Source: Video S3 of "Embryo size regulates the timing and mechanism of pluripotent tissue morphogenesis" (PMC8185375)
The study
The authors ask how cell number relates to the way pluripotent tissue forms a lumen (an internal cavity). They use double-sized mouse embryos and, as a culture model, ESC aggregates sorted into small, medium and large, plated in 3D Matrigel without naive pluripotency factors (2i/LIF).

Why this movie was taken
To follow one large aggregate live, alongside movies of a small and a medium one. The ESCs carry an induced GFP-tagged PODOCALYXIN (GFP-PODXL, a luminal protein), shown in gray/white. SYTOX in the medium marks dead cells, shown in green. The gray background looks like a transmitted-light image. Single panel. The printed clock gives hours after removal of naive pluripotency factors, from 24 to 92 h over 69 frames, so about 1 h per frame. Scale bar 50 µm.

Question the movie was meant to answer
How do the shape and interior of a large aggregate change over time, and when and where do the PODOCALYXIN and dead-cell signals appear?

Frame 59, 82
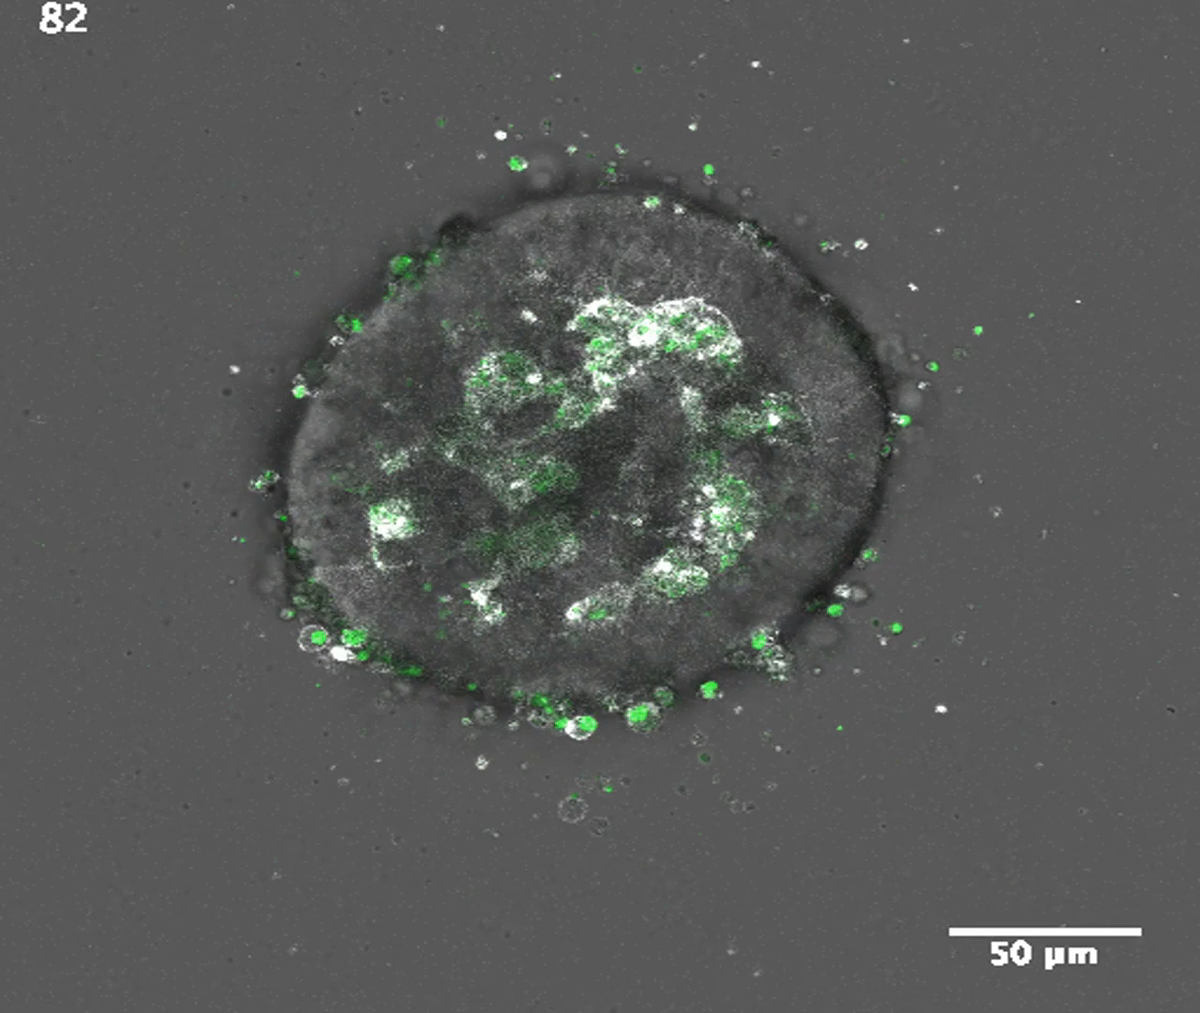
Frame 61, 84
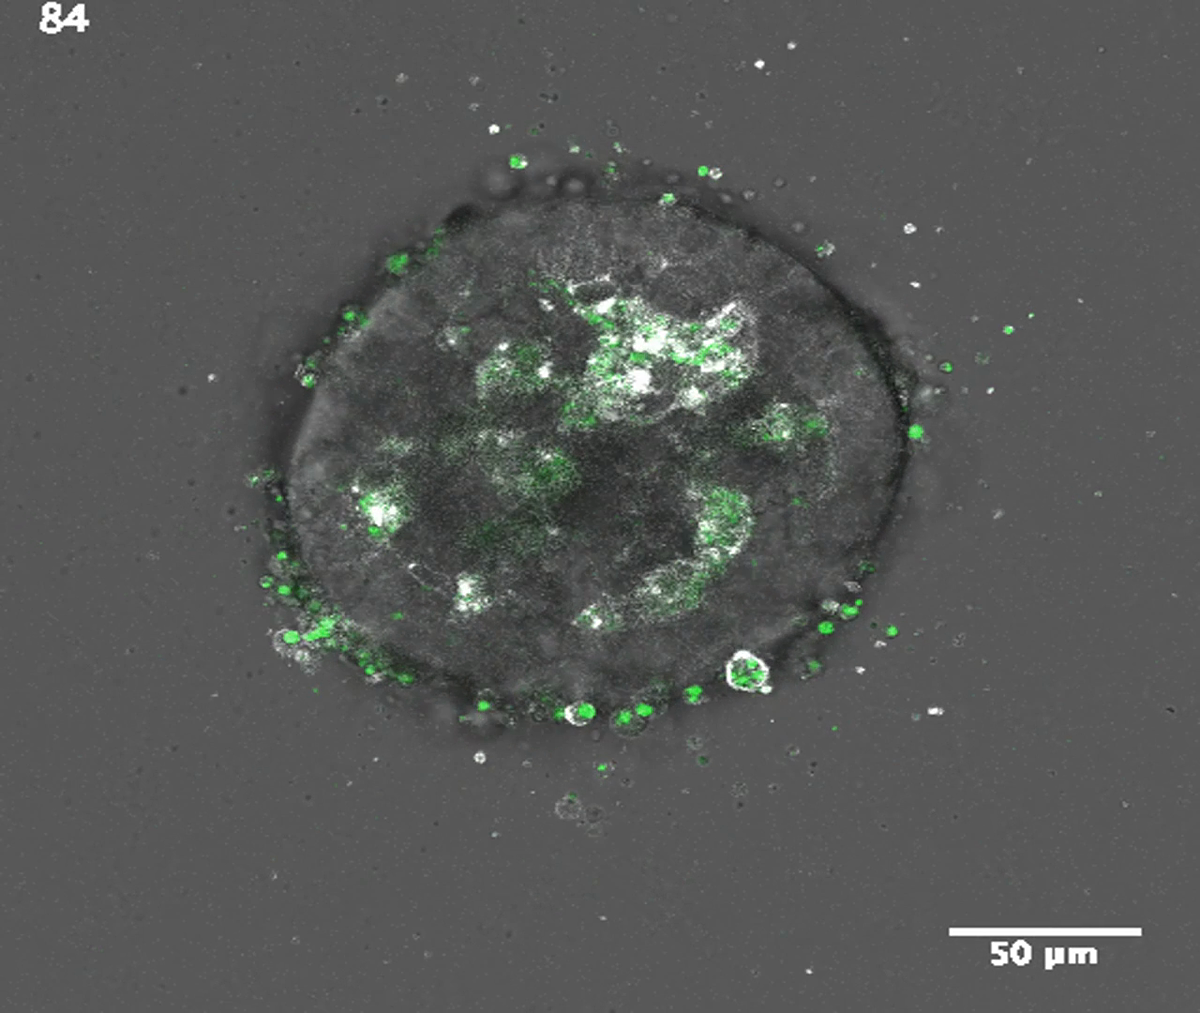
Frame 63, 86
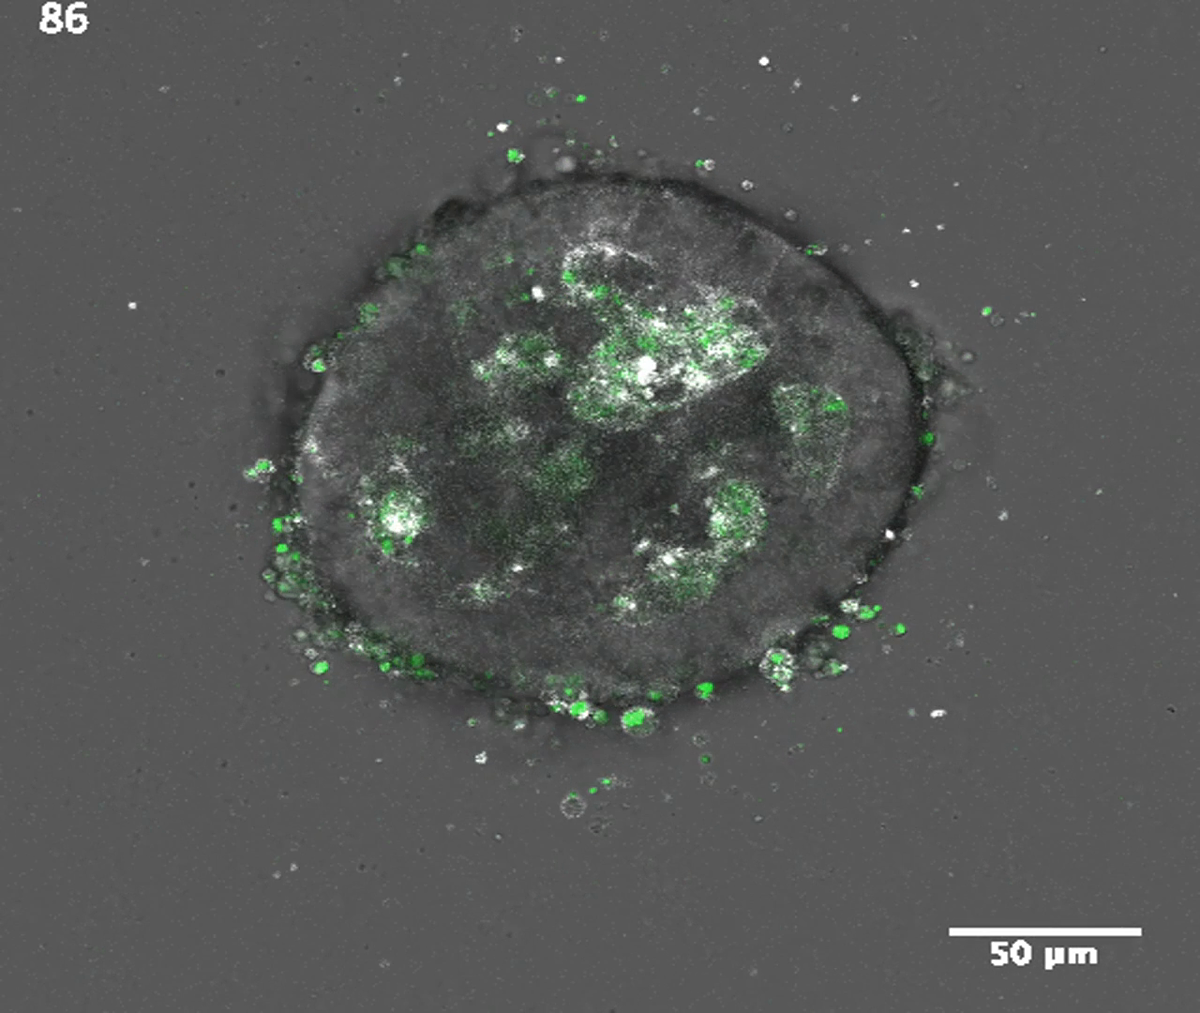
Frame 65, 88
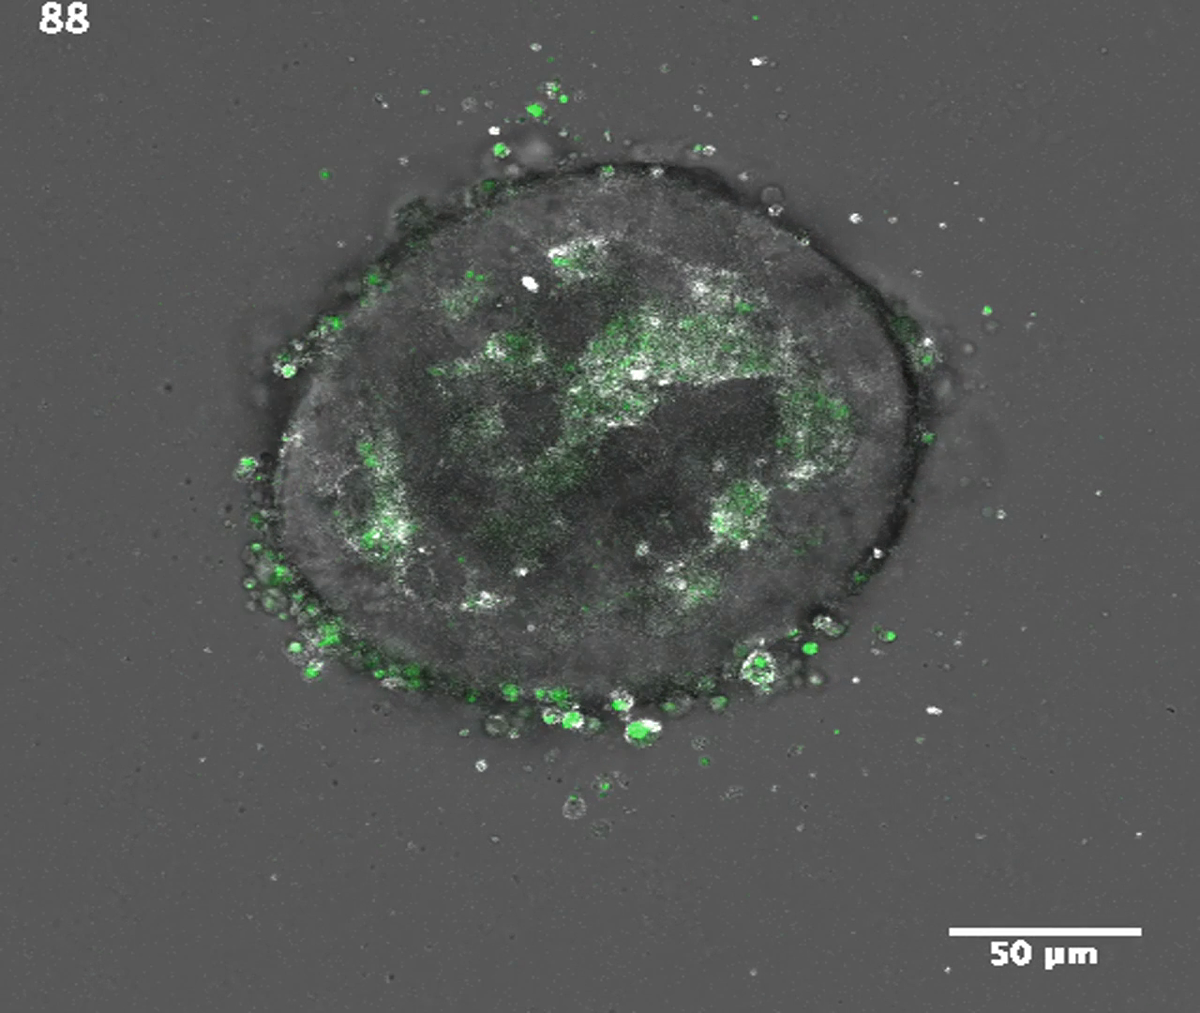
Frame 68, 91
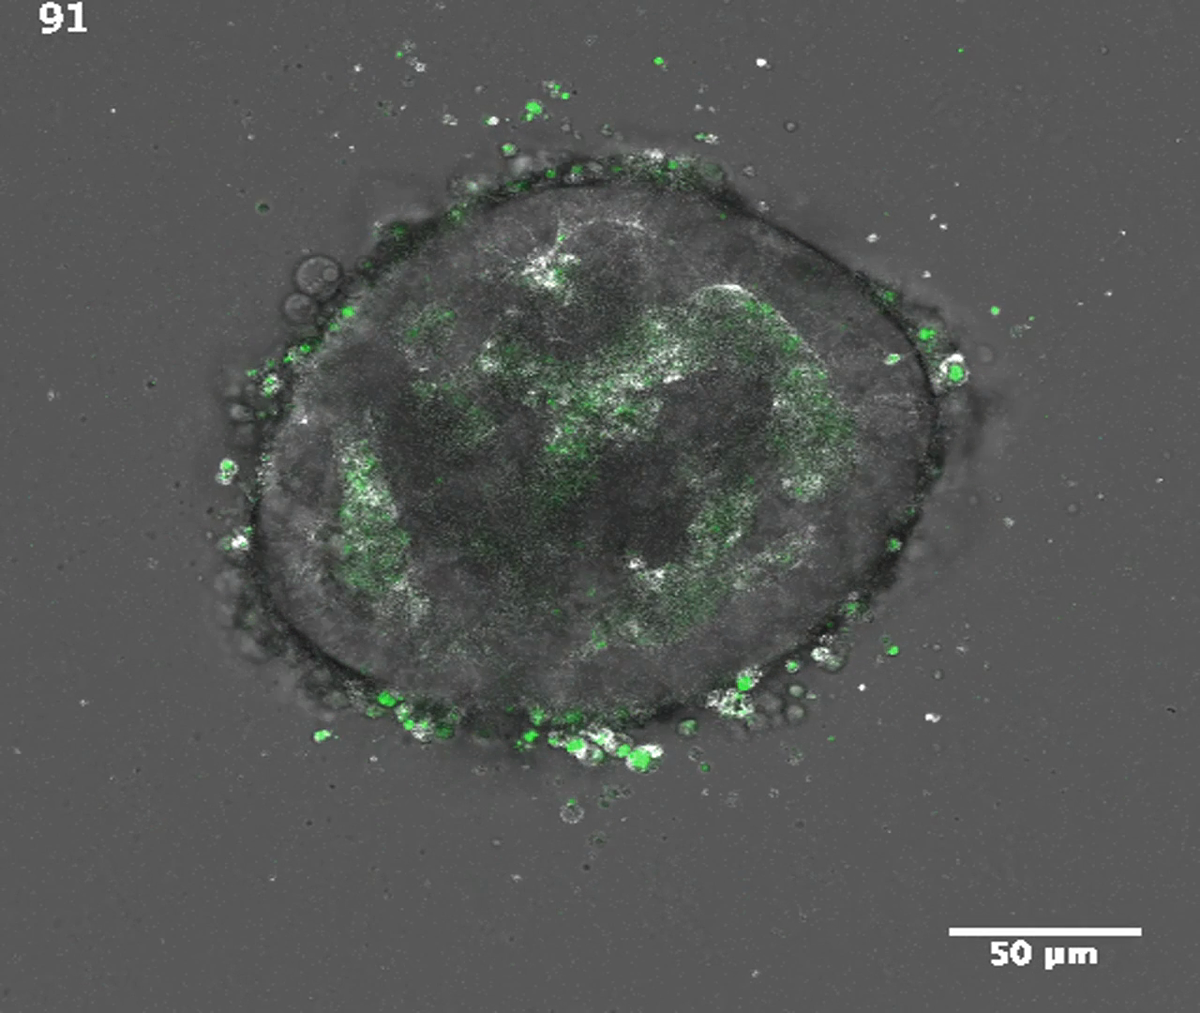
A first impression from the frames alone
Compartments may form a moat around a living inner island, or the dark area may be the lumen. Seen: as the upper band, side-flank site and lower-flank band link up, they partly encircle a dark area poor in both PODXL and SYTOX. At 88 to 91 h its boundary with the upper band is unusually sharp and nearly straight, about 30 µm long, with an angular corner. Inference: rim cells and inner survivors may both face one shell-shaped, debris-filled lumen, leaving an island of living cells. That topology differs from a single central cavity. The reverse reading is also open: the dark area is a cleared, fluid-filled lumen and the grainy bands are dying tissue around it. The notes favour living cells, but no nuclei are visible. Light loss in deep tissue could also darken it.

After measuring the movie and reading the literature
Debris pockets partly ring a dark inner area
In one large aggregate, pockets of dead-cell debris partly surround a dark inner area late in the movie; it may be cells not yet dead, a layout the paper's photographs show a day earlier, but the movie cannot tell cells from a dim cavity.

The test that would settle this, nuclei or membranes at 86-92 h, cannot be run on the movie. My stand-in, texture that persists like cells, failed its own control. What follows about living cells is inference from one aggregate in one plane.

In large aggregates cells touching the matrix survive, inner cells die and small cavities merge. The first reader asked what fills the middle late on. The pattern is real. From about 82 h a dark area poor in PODOCALYXIN and SYTOX lies among grainy bright pockets. Its border with the upper pocket is straight for 30-36 µm in 4 of 4 frames from 87 to 90 h, by a robust fit to 31-39 of 47 columns, and both signals fall within about 3 µm. It is the straightest stretch inside the aggregate in only 4 of 7 frames, so "unusual" is half supported. Video compression does not explain it. Pockets lie in 88-100% of directions, but this was so at the start, and five to seven stay separate: partly encircled, not a closed moat.

SYTOX in the dark area is no higher than in the living rim, and light loss, though present, cannot make such a step. Untreated lumens here are usually full of debris. I therefore lean, at about 50%, to inner cells not yet dead. The grainier left part may be dim debris. Against this, the authors outline the same interior as one lumen, all large aggregates are scored single-lumen at 96 h, and Fig S4B shows 96 h lumens with dim centres. The dark patch also shrinks after 89 h.

The layout is already pictured. Figs S3C, S4A and 3H show debris pockets around a nucleated interior at 72 h, though the text passages read do not discuss it. Peripheral cavities around a core are also known in embryoid bodies. Neither of the two other movies shows the dark island; the medium one shows two pockets merging within about six hours.

What is left as new is small: perhaps survival of an inner island to about 90 h, seen in one aggregate. The stack implied by the 2.5 µm z-step, or a nuclear marker, would decide it.

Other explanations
1) One large or nearly merged lumen with dim, old or DNA-degraded debris at its centre (about 28%). For: Figs S3H and S4B; left part grainy; bright interior pixels fade from 8.5% to 1.8% between frames 52 and 68. Against: smooth lobes lack grain; a stable straight border against bright debris; a band crosses the interior.
2) Cleared, fluid-filled lumen (about 15%). For: the area grows to 88-89 h; the near-dark lumen in S4B Z-VAD (but that is drug-treated). Against: untreated lumens seen are debris-filled; the area then shrinks. Gray below Matrigel (about 50-60 against 87) does not discriminate, since tissue lies above and below.
3) Light loss or a shift in focal plane as main cause (about 7%). For: the centre dims relative to the rim from about 58 h. Against: it cannot make a step of about 3 µm or less between neighbours at equal depth. A plane shift could change which parts are seen.

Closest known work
Nearest: PMC8185375 (opened; source). Same: debris pockets around a nucleated interior in fixed Figs S3C, S4A, 3H. Differs: 72 h, not 87-92 h. Left as new: only the possible persistence to about 90 h and the straight border, in one aggregate.
PMC3991392 (opened): in embryoid bodies multiple cavities appear first at the periphery and never at the centre, citing Coucouvanis and Martin 1995 (not opened). Differs: embryoid bodies, no live death marker.
PMC4048262 (opened): embryoid-body cells off the basement membrane die and are cleared; mutants retain debris. No island in passages read.
PMC12238380 (opened): lumen number rises with initial cell number, then fuses to one; epiblast lumens fuse by cell motion. No island in passages read.

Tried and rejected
Texture persistence to tell cells from fluid: failed, living rim barely beat a rotated null. Per-column edge finding: scattered; the straight line rests on a robust fit to 31-39 of 47 columns. Straightness against other arcs: straightest in 4 of 7 frames only, and the test is confounded by thin blobs. Gray level as evidence of cells: rejected, the centre is dim earlier. Dark-patch growth: threshold-dependent and reversed after frame 66. Enclosure over time: no rise. Compression as cause of the edge: not supported. PMC2150674 was unavailable.

